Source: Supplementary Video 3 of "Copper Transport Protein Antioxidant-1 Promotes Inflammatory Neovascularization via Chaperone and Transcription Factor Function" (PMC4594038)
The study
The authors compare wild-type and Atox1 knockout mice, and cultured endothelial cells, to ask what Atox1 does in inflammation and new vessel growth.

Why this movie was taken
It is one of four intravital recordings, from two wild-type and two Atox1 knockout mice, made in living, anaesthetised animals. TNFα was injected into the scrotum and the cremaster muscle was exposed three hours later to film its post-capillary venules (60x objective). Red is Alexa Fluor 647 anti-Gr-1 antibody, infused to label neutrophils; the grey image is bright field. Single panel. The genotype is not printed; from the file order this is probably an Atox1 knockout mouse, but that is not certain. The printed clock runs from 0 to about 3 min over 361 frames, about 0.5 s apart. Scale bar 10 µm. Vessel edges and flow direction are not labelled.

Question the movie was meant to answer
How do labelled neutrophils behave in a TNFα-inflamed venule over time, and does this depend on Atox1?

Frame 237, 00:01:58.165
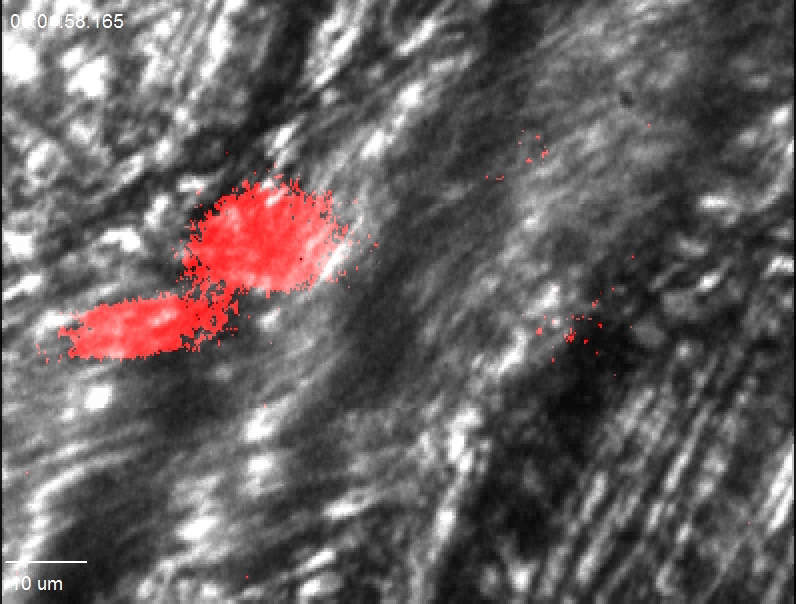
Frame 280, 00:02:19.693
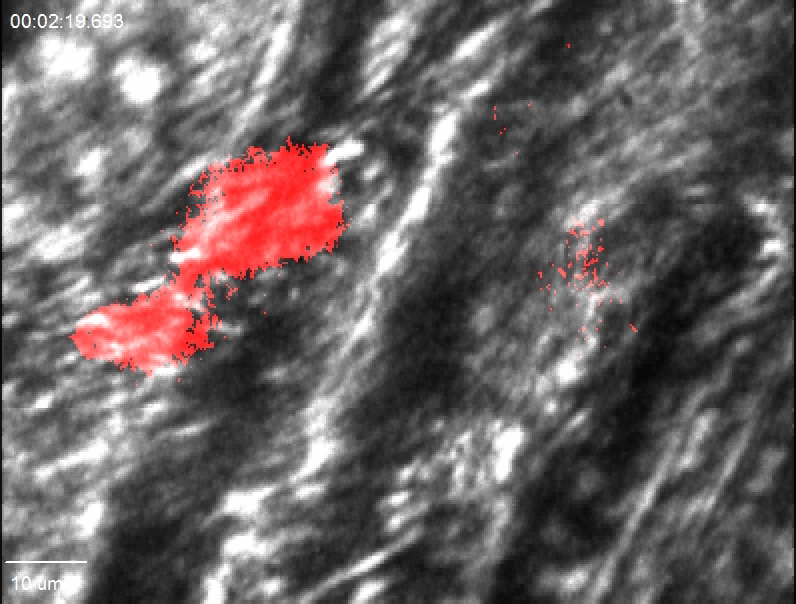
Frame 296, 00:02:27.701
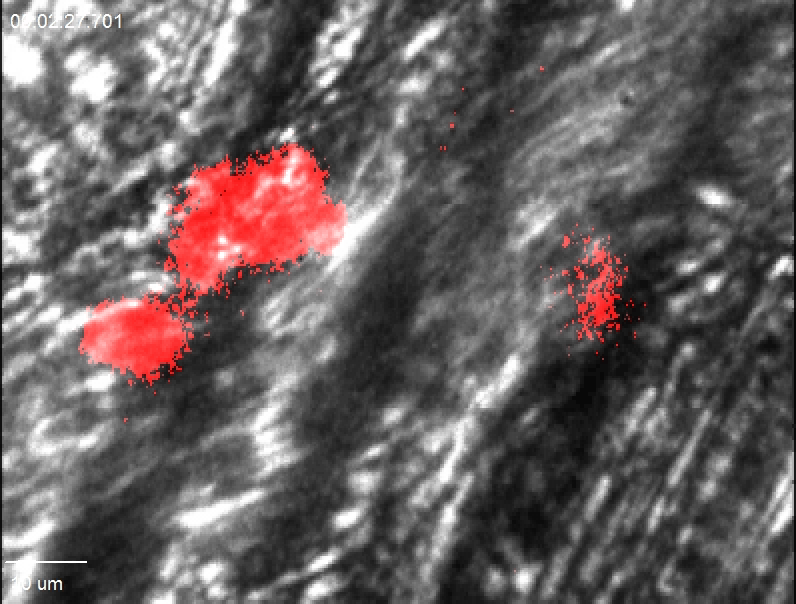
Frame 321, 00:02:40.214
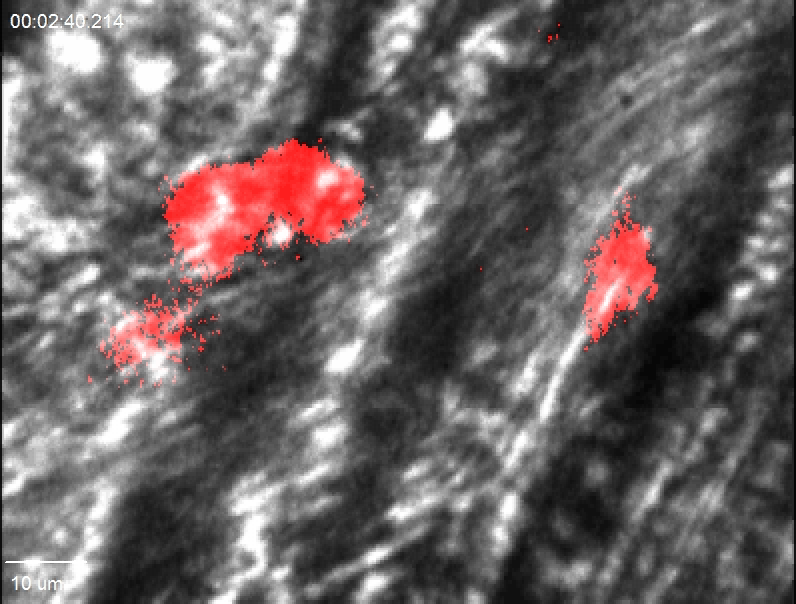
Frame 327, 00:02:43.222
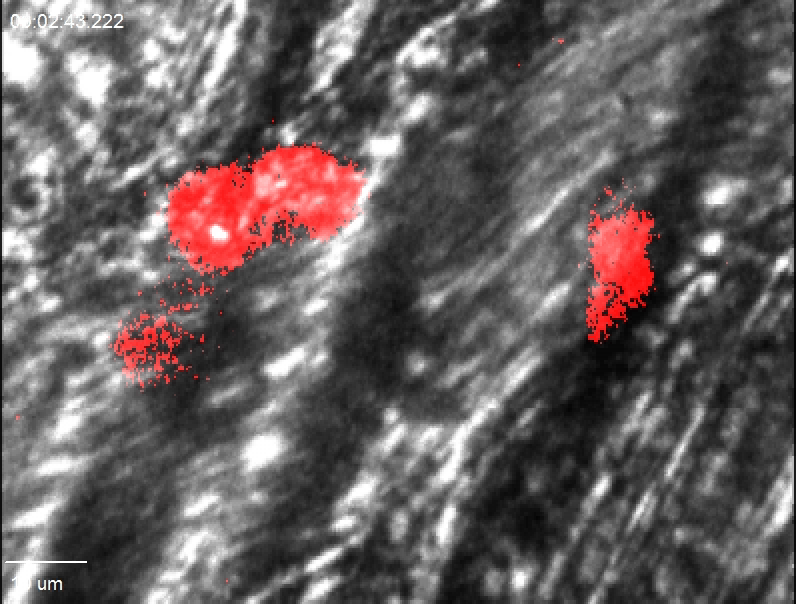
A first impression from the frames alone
The streaked band may be the venule lumen, which would put the left file and the muscle-side cell at opposite walls or outside it. Frames: in the later part a smooth band of fine parallel streaks lies between two bright oblique lines. The leader and follower lie on one side and the muscle-side cell along the other; the band itself then carries only scattered Gr-1 specks. Known: moving blood often appears as axial streaks in bright field, and hours after TNFα many neutrophils have already left vessels. Inference: the band may be the lumen, and the crawling cells may be mural, perivascular or interstitial. This would change the reading from intraluminal crawling. Earlier cells overlie the band, so they may have been on its near or far wall. The streaks may equally be stationary fibres.

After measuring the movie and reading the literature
Streaked band is part of one wide venule
The fine streaks are moving blood, but the moving zone is about 42 µm wide and extends well beyond the streaked band, so most of the labelled neutrophils lie over it, while the leading body regularly overlaps its edge and whether any cell is inside or outside the vessel lining cannot be told.

What cannot be tested comes first. The movie has no plasma dye, endothelial label or depth, so no cell over the vessel can be assigned to the luminal or the abluminal face.

The first reader saw fine streaks between two bright lines and proposed that this band is the lumen, with the crawling neutrophils at its walls or outside. The suggested check, whether the pattern persists between frames, can be run.

The streaks move. In the two band patches 95 of 96 frame pairs, half a second apart, fall below 0.75 correlation; in three muscle patches only 15 of 144 do. Shake or defocus would affect both. The change is not complete: vessel patches stay somewhat above the value for unrelated patches, so a weaker static pattern is superimposed. Moving blood is the natural reading, though inferred.

The band is not the whole moving zone. A strip 41-42 µm wide changes, early and late. The bright lines are about 26 µm apart and the left one is some 13 µm inside the strip. Tissue left of it changes in 48 of 48 pairs; the ridge itself is mixed, 33 of 48. The lines share the angle of the nearby muscle, unlike the streaks, so I infer shadows of fibres, not a wall.

The follower overlies the moving zone in 15 of 15 outlines. The muscle-side cell mostly does, near the right wall, with more than 20% overlap of stationary tissue in 2 of 36. The leading body is different: more than 20% in 37 of 41 outlines, reaching a median 5 µm past the mapped left wall. The size depends on the threshold, and smoothing, a red-cell-free layer, drift or a bulging cell could each contribute. Mural or transmigrating is therefore a serious rival for this one body, about 40%. 'Opposite walls' is right for it and the muscle-side cell; 'outside the lumen' is not supported for the follower and undecided for the leading body.

All three other movies show one wide changing vessel holding 79-98% of labelled pixels. I did not test wall overlap there.

The paper scores such cells as adherent. Fig. 4 shows this field as WT, and supplement page 16 names it WT-1. The authors draw no vessel outline, and the searched terms for crawling, lumen and extravasation are absent.

That motion separates lumen from wall is established (PMC4059650), and luminal and sub-endothelial crawling in TNF-treated cremaster venules is shown with wall labels (PMC6303217). The finding is real but ordinary.

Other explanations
1. The narrow band alone is the lumen and the left file is outside. Against: left of the bright line 48/48 pairs are below 0.75 and the follower overlies stationary tissue by 0-2% in 15/15 outlines. For: the ridge is partly static (0.64, 33/48), and the leading body does overlap the edge. About 7%.
2. Streaks are stationary fibres. Against: 95 of 96 pairs in the two band patches below 0.75, muscle 15 of 144. For: correlation stays above the unrelated-patch floor, so some static pattern is superimposed. About 1%.
3. Leading body is mural, transmigrating or subendothelial. For: above 20% overlap in 37/41 outlines, reach 5.0 µm. Against or neutral: map smoothing (sigma about 2 µm), a red-cell-free layer at the wall (1.8 µm in PMC4059650), an early wall map shifted to late frames, threshold dependence (17-39%), and a cell bulging on the side wall looks alike. About 40%, for this one body.
4. Tissue motion or defocus causes the change. Against: shifts searched, muscle in the same frames stable; some muscle pairs (4-6 of 48) do drop. About 1%.
5. Overlay pixels cause it. Against: red masked in the maps; band patches 0.1-1% red. About 1%.

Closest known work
Nearest opened: PMC4059650 (passages): label-free THG imaging of cremaster and ear vessels; fast blood appears as lines, and scan lines without movement are assigned to the wall. Same principle; differs in modality, no neutrophils.
PMC6303217 (passages): TNF-stimulated cremaster venules with CD31 and pericyte markers; luminal adhesion and crawling, crossing, then sub-endothelial crawling. Same candidate positions; has the 3D wall labels missing here.
PMC9672103, PMC3448630, PMC4007766 (abstract openings only) and PMC8310548: neutrophils at venular walls; combined bright-field and fluorescence video.
Left as new: only the vessel extent in this particular recording.

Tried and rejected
Global phase correlation gave -40 and -58 px outliers at frames 281 and 321; I registered on muscle patches. The pixelwise static-fraction map went against a clean reading: it gave 25-59% overlap for most cells, including mid-lumen ones, because static stripes cross the vessel; I relied on the shift-tolerant map instead. At the sampled frames 86-99% of red pixels lie in the union lumen mask, but that mask was filled under cells, so it favours my reading. The single low leading-body value (6%, frame 280) is one sample; the denser count in a check replaces it. Flow direction not measured.

